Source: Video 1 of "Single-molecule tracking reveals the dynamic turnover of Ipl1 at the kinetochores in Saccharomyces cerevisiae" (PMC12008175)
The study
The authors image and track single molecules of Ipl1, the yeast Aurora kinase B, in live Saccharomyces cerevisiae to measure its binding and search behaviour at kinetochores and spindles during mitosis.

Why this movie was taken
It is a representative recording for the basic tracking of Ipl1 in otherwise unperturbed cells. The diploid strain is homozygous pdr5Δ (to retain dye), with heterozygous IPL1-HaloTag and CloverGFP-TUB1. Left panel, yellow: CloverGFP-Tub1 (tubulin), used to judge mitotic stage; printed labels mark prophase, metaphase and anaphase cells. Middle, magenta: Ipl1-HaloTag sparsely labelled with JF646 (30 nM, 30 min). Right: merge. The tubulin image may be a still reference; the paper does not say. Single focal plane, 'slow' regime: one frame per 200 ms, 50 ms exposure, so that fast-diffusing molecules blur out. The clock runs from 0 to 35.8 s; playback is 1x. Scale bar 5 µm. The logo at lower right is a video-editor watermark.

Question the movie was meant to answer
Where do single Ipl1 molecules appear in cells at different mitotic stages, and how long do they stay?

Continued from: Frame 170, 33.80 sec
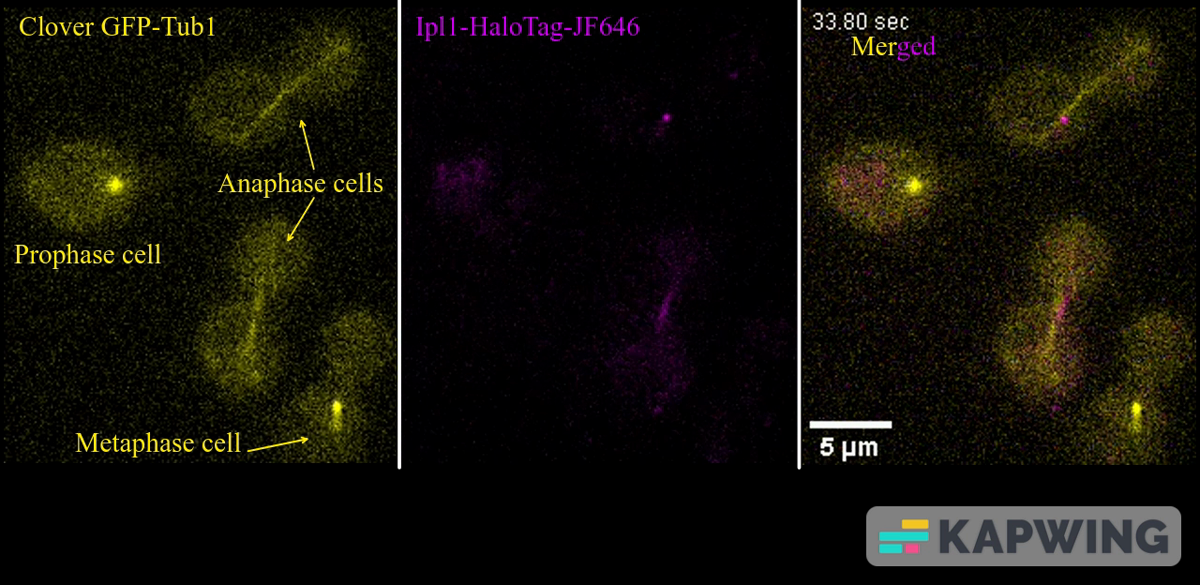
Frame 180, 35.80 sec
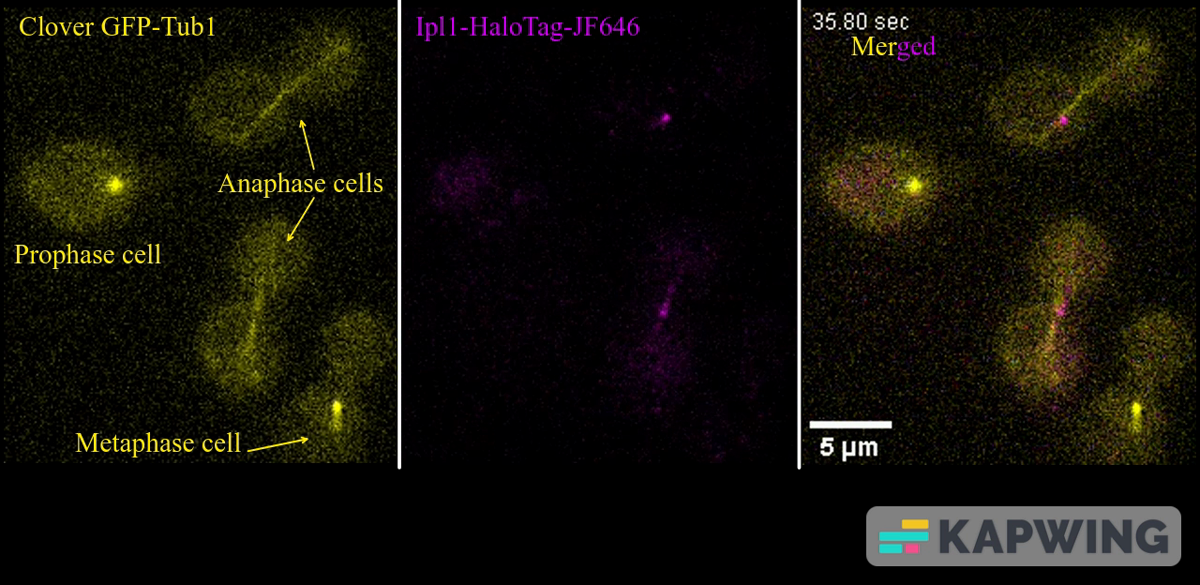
Ipl1 holds its spindle-bound pool to the end of the movie. In the upper anaphase cell the mother-side focus stays almost in place for the whole 2 s, so this site has been occupied since at least 30.8 s. The weak spot at the fixed off-spindle site keeps reappearing to 35.8 s. In the lower cell, the central streak shortens from its budward side by 34.8 s and becomes a compact focus with a faint budward tail, through sliding, exchange or loss of neighbouring molecules at the midzone.

Metaphase Ipl1 makes one more brief appearance. A spot emerges at 34.8 s, is brightest at 35.2 s, lies about 1 µm further from the imaged spindle by 35.4 s and is gone by 35.6 s; a separate weak spot flickers over 2 µm away, toward the adjoining cell body, from 34.4 to 35.6 s. A mobile molecule or rebinding would both fit. Prophase Ipl1 forms a last weak spot near the pole at 34.6–35.4 s.

Over the recording, anaphase spindles kept Ipl1 visible longest. Bright metaphase and prophase foci lasted from one frame to about five seconds, on top of dim, flickering sites that stayed detectable longer. Bleaching, focus and multiple molecules per spot keep these from being single-molecule residence times.

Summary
Ipl1 cycles between a mobile pool and chromosomal or microtubule sites. From other work, its passenger complex corrects kinetochore attachments before anaphase (PMC12170873), then moves onto the spindle once Cdc14 dephosphorylates Sli15 (PMC3928436). This movie samples cells on either side of that switch rather than following one through it.

On the anaphase spindles, Ipl1 formed several foci at 0 s. In the lower cell, the brightest midzone site changed (about 0.7 µm mother-side by 3.6 s, back budward at 11.0 s), and signal was still present at 35.8 s. In the upper cell, bud-side foci faded, while the mother-side region kept one or two foci throughout, though dim at 29.2 s. In metaphase, a dim site stayed detectable with interruptions until about 15 s, beneath bright foci that came and went nearby; the longest bright phase ran from 15.6 to about 20 s. In prophase, a spot at the pole came and went (6.0–9.4 s and around 15–20 s), with two further spots at 15.4 s. Overall signal dropped, probably through bleaching as well as unbinding.

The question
The movie answers where Ipl1 appears fairly clearly for anaphase, less so earlier, and how long it stays only partly. Anaphase Ipl1 lies along the spindle, and spindle regions remain occupied for most or all of the recording (0, 6.4, 15.4 and 35.8 s). Metaphase foci appear beside the spindle, but the two channels are offset by about half a micrometre, so many probably lie on it; bright ones last from one frame to about five seconds (8.8, 15.6–20 and 26.2–27.8 s). Prophase Ipl1 sits about 0.3 µm from the pole for up to several seconds at a time, fitting clustered kinetochores, while outer spots 1.5 µm or more away are unexplained. Kinetochore binding is inferred, because no kinetochore is marked and the tubulin is a still reference. Bleaching, focus loss and several molecules per spot prevent true residence times, and one or two cells per stage cannot establish stage differences.

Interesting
1. In the upper anaphase cell, Ipl1 occupies two mother-side sites about 1 µm apart that gain and lose signal independently, and between 30.2 and 30.8 s the focus shifts about 0.7 µm budward, ending about 0.3 µm from the earlier budward site. It may slide, or molecules may exchange between sites. Confidence is high for the shift, low for the cause. Faster imaging with live tubulin and an Ase1 midzone marker, over many cells, would test both.

2. Metaphase Ipl1 foci switch among places 1 µm or more apart (24.8–29.2 s), while a dim site persists earlier. This favours rebinding at neighbouring sites over one cluster moving through focus, but does not exclude motion. I am sure of the switching, not its cause. Simultaneous kinetochore imaging (Mtw1, for example) in several focal planes would separate them.

3. Some spots stay fixed off the spindle: one at the lower mother cell's margin for about 12 s (7.4–19.2 s), and one recurring beside the upper spindle late in the movie. They could be immobile dye or Ipl1 on something else, so long residence alone does not prove spindle binding. The prophase haze, centred about 3 µm from the pole, is likewise perhaps vacuolar dye. Confidence is high that the spots are fixed, low on their identity. Dye-treated cells lacking HaloTag, with nuclear and vacuolar markers, would test this.

